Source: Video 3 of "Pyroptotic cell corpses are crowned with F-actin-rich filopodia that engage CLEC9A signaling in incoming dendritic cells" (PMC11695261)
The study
The authors trigger inflammasome signalling in cultured macrophages and other cells, which can lead to pyroptosis (an inflammatory, lytic form of cell death). They image the cells to learn about their structure and actin during this process.

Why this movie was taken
It goes with Fig. 1a and follows live cells after NLRP3 inflammasome activation. The cells are primary mouse bone marrow-derived macrophages primed for 4 h with LPS, then given nigericin (5 µM in the methods; activates NLRP3) together with 1 µM SiR-actin, and imaged immediately. Green: PLCδ-PH-GFP, a probe that binds the lipid PI(4,5)P2 and is used to label the plasma membrane. Magenta: SiR-actin, a dye for filamentous actin. Single panel, live fast Airyscan confocal; Fig. 1a shows maximum projections of Z-stacks. The printed clock runs from about 2 min 53 s to 15 min 21 s over 34 frames, roughly 23 s apart; whether its zero is exactly nigericin addition is not stated. Scale bar 10 µm according to the Fig. 1a legend.

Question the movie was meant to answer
How do the plasma membrane and F-actin of a macrophage change over time after nigericin, and where in the cell?

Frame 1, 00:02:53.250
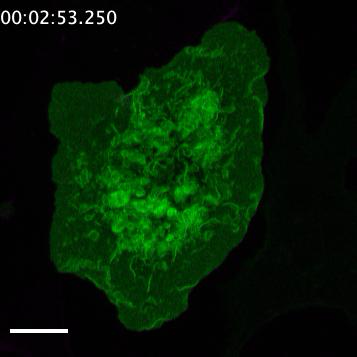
This macrophage is still intact, well spread and attached, with broad thin lamellae around a thicker, heavily folded centre. PLCδ-PH-GFP binds PI(4,5)P2, a lipid of the inner plasma membrane leaflet that helps anchor the cortex and recruit actin regulators. The probe marks a continuous cell edge, curved ridges that are probably dorsal ruffles, and a few small rings near the margin that could be macropinocytic cups or young macropinosomes. The bright centre probably reflects folded surface membrane and cell thickness summed in projection, plus some unbound probe, rather than a local rise in PI(4,5)P2.

Normally, branched actin pushes out lamellae and ruffles while the cortex supports the membrane. LPS has primed the cell by raising NLRP3 and pro-IL-1β. In other work, nigericin exchanges K+ for H+, and the resulting K+ loss drives NLRP3 to activate caspase-1; gasdermin D then forms pores, and NINJ1 promotes final rupture. The movie asks how membrane and F-actin change along that path.

The frame shows no ballooning or rupture, and whether NLRP3 is already active cannot be seen. SiR-actin is almost absent, which says nothing about F-actin content: the dye was added with nigericin, and in the study's companion wild-type and Gsdmd-deficient movies intact macrophages largely keep it out. Its absence here therefore fits an unbroken membrane.

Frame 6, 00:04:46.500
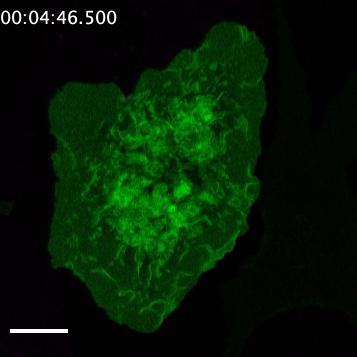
The macrophage is still remodelling its edge and shows no sign of lysis. Along the right and lower-right flank, the margin pulls in by about 1–1.6 µm and its smooth outline becomes ruffled, while the opposite side of the lower lobe pushes out by about 2 µm. This mix of local advance and retraction suggests that Rac- and Arp2/3-driven branched actin and actomyosin contraction are still working, so F-actin is probably dynamic. SiR-actin cannot report it, because the dye still does not label the cell, as expected while its membrane excludes it.

On the retracting flank, PLCδ-PH-GFP ridges give way to rings about 2–3 µm across, probably ruffles closing into macropinocytic cups. Small swellings of the membrane are an alternative, but the rings do not grow into balloons here. The probe still marks edge and folds, so there is no wholesale loss of PI(4,5)P2. Nigericin may already be draining K+, but ruffling is normal in macrophages and cannot be assigned to NLRP3.

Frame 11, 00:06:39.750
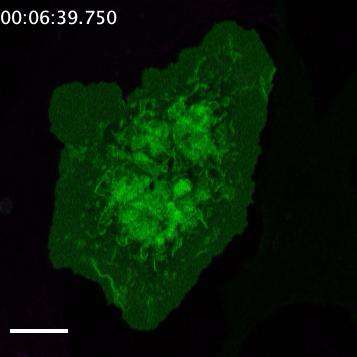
The macrophage has calmed the ruffling on its lower lobe while still shifting its edges, so it remains motile and unruptured. On the lower-right flank, the ridge marked by PLCδ-PH-GFP separates from the margin, moves inward, then breaks up and fades within about two minutes, as expected when branched actin at the edge feeds retrograde flow and then disassembles. The lower-left margin then pulls in by about 2 µm, with a long fold gathered just inside it, while the upper-right corner pushes out by a similar amount.

The earlier flank rings disappear without swelling, which argues against ballooning. They could have collapsed or closed into macropinosomes, which lose PI(4,5)P2 soon after sealing.

Why ruffling declined is unclear. Proton entry through nigericin may be acidifying the cytosol, which inhibits actin-driven ruffling in other cells, but ruffles also come and go normally. SiR-actin remains almost absent, so F-actin changes are inferred from membrane movement.

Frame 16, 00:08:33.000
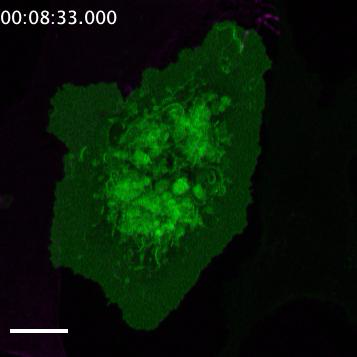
The macrophage is simplifying its surface while staying spread and unruptured. Across the lower lobe, PLCδ-PH-GFP ridges and small folds break up and fade, leaving a smoother lamella, so the earlier decline in ruffling has spread. Actin-driven protrusion has not stopped, however: a new ridge forms at the upper tip, then moves about 2 µm inward with small rings behind it, like a ruffle carried by retrograde flow.

Around the centre, some folds give way to rounded lobes 2–3 µm across, which could be early swelling or loosening of membrane from its cortex, although none balloons. A dark, PLCδ-PH-GFP-poor compartment about 3 µm wide also becomes distinct at the centre's upper-left edge. It is possibly a vacuole, since nigericin swells acidic organelles in other cells.

SiR-actin now marks filaments just beyond the upper tip and rises evenly in a cell along the upper-left and left sides that lacks the probe. This macrophage stays dark apart from a faint overlap at the new ruffle. Because the companion movies show the dye mainly in permeabilised macrophages, the labelled neighbour has probably already lysed, while this cell's membrane still holds.

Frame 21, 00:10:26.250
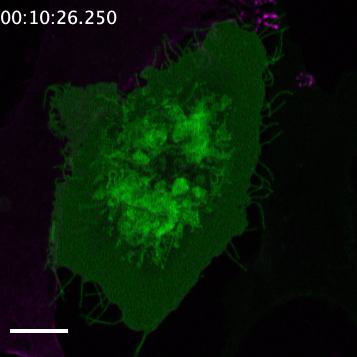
The macrophage switches from ruffling to sending out filopodia around most of its perimeter. Short spikes lined by PLCδ-PH-GFP appear almost together by about 9:18, up to 3 µm long within one frame interval. By 10:26 many extend 3–4 µm and the longest 5–6 µm, fast but plausible for actin-driven elongation. They extend beyond the old margin while the cell body barely retracts, so most are not retraction fibres. Meanwhile the upper-tip ruffle disappears and the left edge becomes frayed.

Their near-simultaneous onset suggests a cell-wide signal, perhaps ion flux, favouring formin- or Ena/VASP-built bundles over Arp2/3 networks. Early gasdermin D pores are another candidate, but Gsdmd-deficient macrophages in a companion movie also grow spiky edges after nigericin, so pores may not be required. PI(4,5)P2 can recruit I-BAR proteins that help shape filopodia. The trigger is a guess, and an actin core is not yet shown.

A SiR-actin-rich object appears as streaks against the right margin at 10:03 and as a rosette a few micrometres outside it at 10:26. The neighbour there is unlabelled, so this is probably one mobile fragment, perhaps from a lysed cell.

The central lobes do not balloon, weakening the early-swelling reading. The supposed vacuole fades, so it may have been a gap between folds.

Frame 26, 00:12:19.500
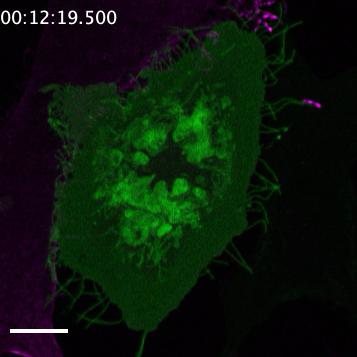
The macrophage keeps its new filopodia while its folded centre opens out, and it remains unruptured. The body outline holds almost still as several right-flank and upper-tip filopodia reach about 6–7 µm, bend and cross, so outgrowth continues, more slowly than the initial burst. Some tips carry PLCδ-PH-GFP beads, perhaps small membrane swellings or contacts.

In the centre, fine folds merge into smoother lobes, and a probe-poor gap steadily darkens and widens from about 6 to 8 µm. This could be swelling that unfolds surface membrane and lifts the cell top out of the imaged volume, possibly over a probe-excluding nucleus. Local PI(4,5)P2 loss is an alternative, but bright lobes and edges argue against global loss. Gasdermin D pores could drive water entry, but they are not visible here.

SiR-actin keeps rising in the upper-left neighbour, and this cell's processes overlap it, so the brighter fringe there does not show actin cores: right-flank filopodia, away from that neighbour, gain no clear signal. The rosette outside the right flank gives way to a SiR-actin-rich streak at a filopodium tip, which then stays there. If they are one object, the filopodium probably touched and held a drifting fragment rather than building that actin itself.

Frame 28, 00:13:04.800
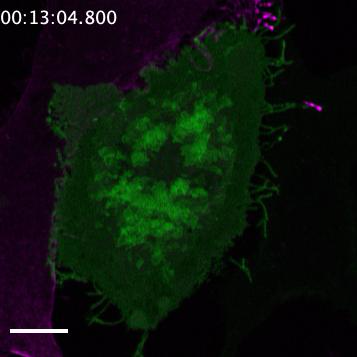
The macrophage now appears to lose support for its surface: filopodial growth stops and many filopodia deform, mostly after 12:42. Just before that, the lower tip frays and lower-left filopodia kink. By 13:04 some filopodia are shorter or gone and others bent or beaded, although several on the right still reach 5–7 µm. The lower-right pair is reduced to a piece that looks cut off from the body, as if its tip stayed attached. The smooth lower margin becomes finely serrated, and the upper-left fringe merges into scalloped lobes. Weakened membrane–cortex links or failing actin bundles would explain this, but SiR-actin is too weak in this cell to tell which.

Swelling also begins: a rounded bleb about 3 µm wide forms at the lower tip with a smaller one beside it. PLCδ-PH-GFP dims on the central lobes, whose sharp edges and fine folds blur, while the dark gap grows hazier, as if probe were leaving the membrane for the cytosol. Ca2+ entry through gasdermin D pores or other membrane damage could activate phospholipase C, cleaving PI(4,5)P2 and weakening cortical anchoring. Swelling or movement during the Z-stack could also blur the folds. The cell's footprint barely changes, so final rupture is not shown.

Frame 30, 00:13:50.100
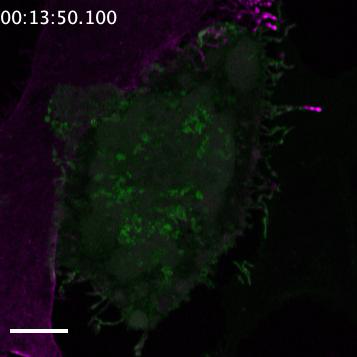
The macrophage is now losing PLCδ-PH-GFP from its surface, swelling into domes and becoming leaky, as expected in lytic pyroptosis. Roughly two-fifths of the probe signal present at 12:19 is gone by 13:27 and nearly two-thirds by 13:50. Lamella and central folds dim first, while a diffuse haze fills the dark gap and a broad dome rises over the cell body. Another dome, about 6 µm wide, forms at the upper tip, and more blebs join those at the lower tip. The footprint barely changes, so adhesion persists.

PI(4,5)P2 cleavage would free the probe into the cytosol. The haze then also fades by 13:50, suggesting that the probe leaks out, probably through gasdermin D pores or larger NINJ1-dependent lesions. Over the same interval, SiR-actin starts to rise in the upper-tip dome and body, so dye enters as probe leaves. This exchange supports loss of the permeability barrier; in macrophages dying by another inflammasome trigger, dye entry likewise coincides with the onset of swelling (PMC5682879). GFP quenching by acid could add to the fading.

Clusters of puncta remain where folds were, possibly vesiculated or still PI(4,5)P2-rich membrane. Bent filopodia, including the seemingly detached piece, keep some probe and begin to take up SiR-actin, so at least some probably retain F-actin.

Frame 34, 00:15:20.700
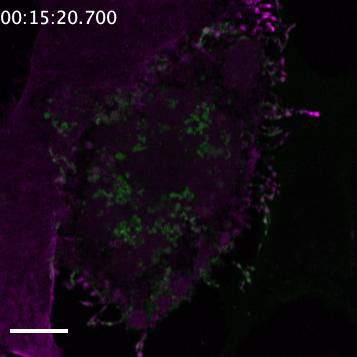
The macrophage has become a permeabilised, still-attached corpse that keeps a fringe of F-actin-rich filopodia. The diffuse PLCδ-PH-GFP haze is nearly gone by 14:35, while SiR-actin keeps rising across the body, including the upper-tip dome and small blebs along the lower margin. Opposite changes in the same domes favour probe escaping through gasdermin D or NINJ1 lesions over swelling beyond the Z-stack, although acid quenching of GFP remains possible.

The diffuse SiR-actin rise in the body probably reflects dye entry through the damaged membrane rather than new polymerisation: in companion movies, nigericin-treated wild-type macrophages label after losing their cytosolic Ca2+ dye, and Gsdmd-deficient ones hardly label. It shows no organised central cortex, and could include actin remnants or nonspecific binding.

The filopodia and margin behave differently. They become the strongest SiR-actin sites of this cell, with beads and short lengths brighter than the body, and several filopodia still reach 5–7 µm. Their actin cores have therefore probably outlasted the membrane barrier, even though they are kinked and beaded. An LPS-transfected macrophage in a companion movie also ends with a crown of SiR-actin-rich filopodia.

Clusters retaining PLCδ-PH-GFP barely move, so some probe stays bound or trapped in collapsed membrane. The footprint also holds, so death leaves an adherent remnant, without a visible burst.

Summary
Nigericin drives K+ loss, known to activate NLRP3 and caspase-1; gasdermin D then permeabilises the membrane. These steps are inferred here. What the movie shows is a macrophage passing from active edge remodelling to an adherent corpse fringed by filopodia. Until about 5 min it ruffles and shifts its margins, as branched actin would produce. Between 6:40 and 8:33 ruffles and folds decline. From about 9:18 filopodia emerge around most of the perimeter, the longest reaching 6–7 µm by 12:19, while the folded centre opens into smoother lobes. From 12:42 to 13:04 filopodia bend, bead or shorten, the margin becomes serrated and the first blebs form at the lower tip. By 13:27 about two-fifths of the PLCδ-PH-GFP signal is lost, diffuse probe fills the body and domes rise. That haze is nearly gone by 14:35. From 13:27 SiR-actin rises diffusely in the body and more strongly along margin and filopodia. PI(4,5)P2 cleavage followed by probe leakage is the likely explanation for the probe loss. The footprint holds to the end, with no visible burst.

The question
The movie answers partly. For the plasma membrane the sequence is clear: ruffles at the edge and folds over the centre (2:53), a smoother lamella (6:39–8:33), perimeter filopodia (10:26), a serrated margin, blurred folds and first blebs (13:04), then domes and probe loss, leaving clusters over the centre and remnants at the margin (13:50–15:20). Loss of probe signal cannot by itself separate PI(4,5)P2 loss, leakage and GFP quenching, but simultaneous SiR-actin entry supports leakage. F-actin is invisible before death, because SiR-actin barely labels intact macrophages here. Once the cell leaks, the dye shows a diffuse body without an organised cortex and bright actin in the margin and filopodia. The movie therefore indicates where F-actin remains, but not when the cortex was lost. One cell without controls cannot tie these changes to NLRP3; the companion Gsdmd-deficient movie ties dye entry to gasdermin D.

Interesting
1. Filopodia appear almost together about 3.5 min before collapse, after ruffling declines. A cell-wide ionic signal may shift actin from Arp2/3 networks to bundles; Gsdmd-deficient macrophages also grow spiky edges after nigericin, so pores may not be needed. Timing: fairly sure; cause: a guess. Test with Lifeact and Ca2+ imaging, formin inhibition, MCC950 and Gsdmd-deficient cells carrying the same membrane probe.

2. Filopodia outlast the membrane barrier. They kink and bead, yet become the brightest SiR-actin sites on the corpse, as in the companion LPS-transfected cell. Such a crown could help other cells touch and recognise the remains. Persistence: fairly sure; function: a guess. Test with phalloidin after fixation, and by adding phagocytes or dendritic cells with and without filopodia blocked.

3. Some central clusters and filopodia, including one seemingly detached piece, keep PLCδ-PH-GFP after most is lost. They may be sealed vesicles or protected PI(4,5)P2. Retention is clear; its meaning is uncertain. Test with a general membrane marker, a PI(4,5)P2-blind PH mutant and electron microscopy.

4. SiR-actin enters as the probe leaves, so it acts partly as a permeability dye, and the neighbour that labelled earlier had probably already lysed. Dye gain could be mistaken for actin assembly. Fairly sure. Test with preloading, verapamil to block efflux, and propidium iodide with Ninj1-deficient cells or glycine.

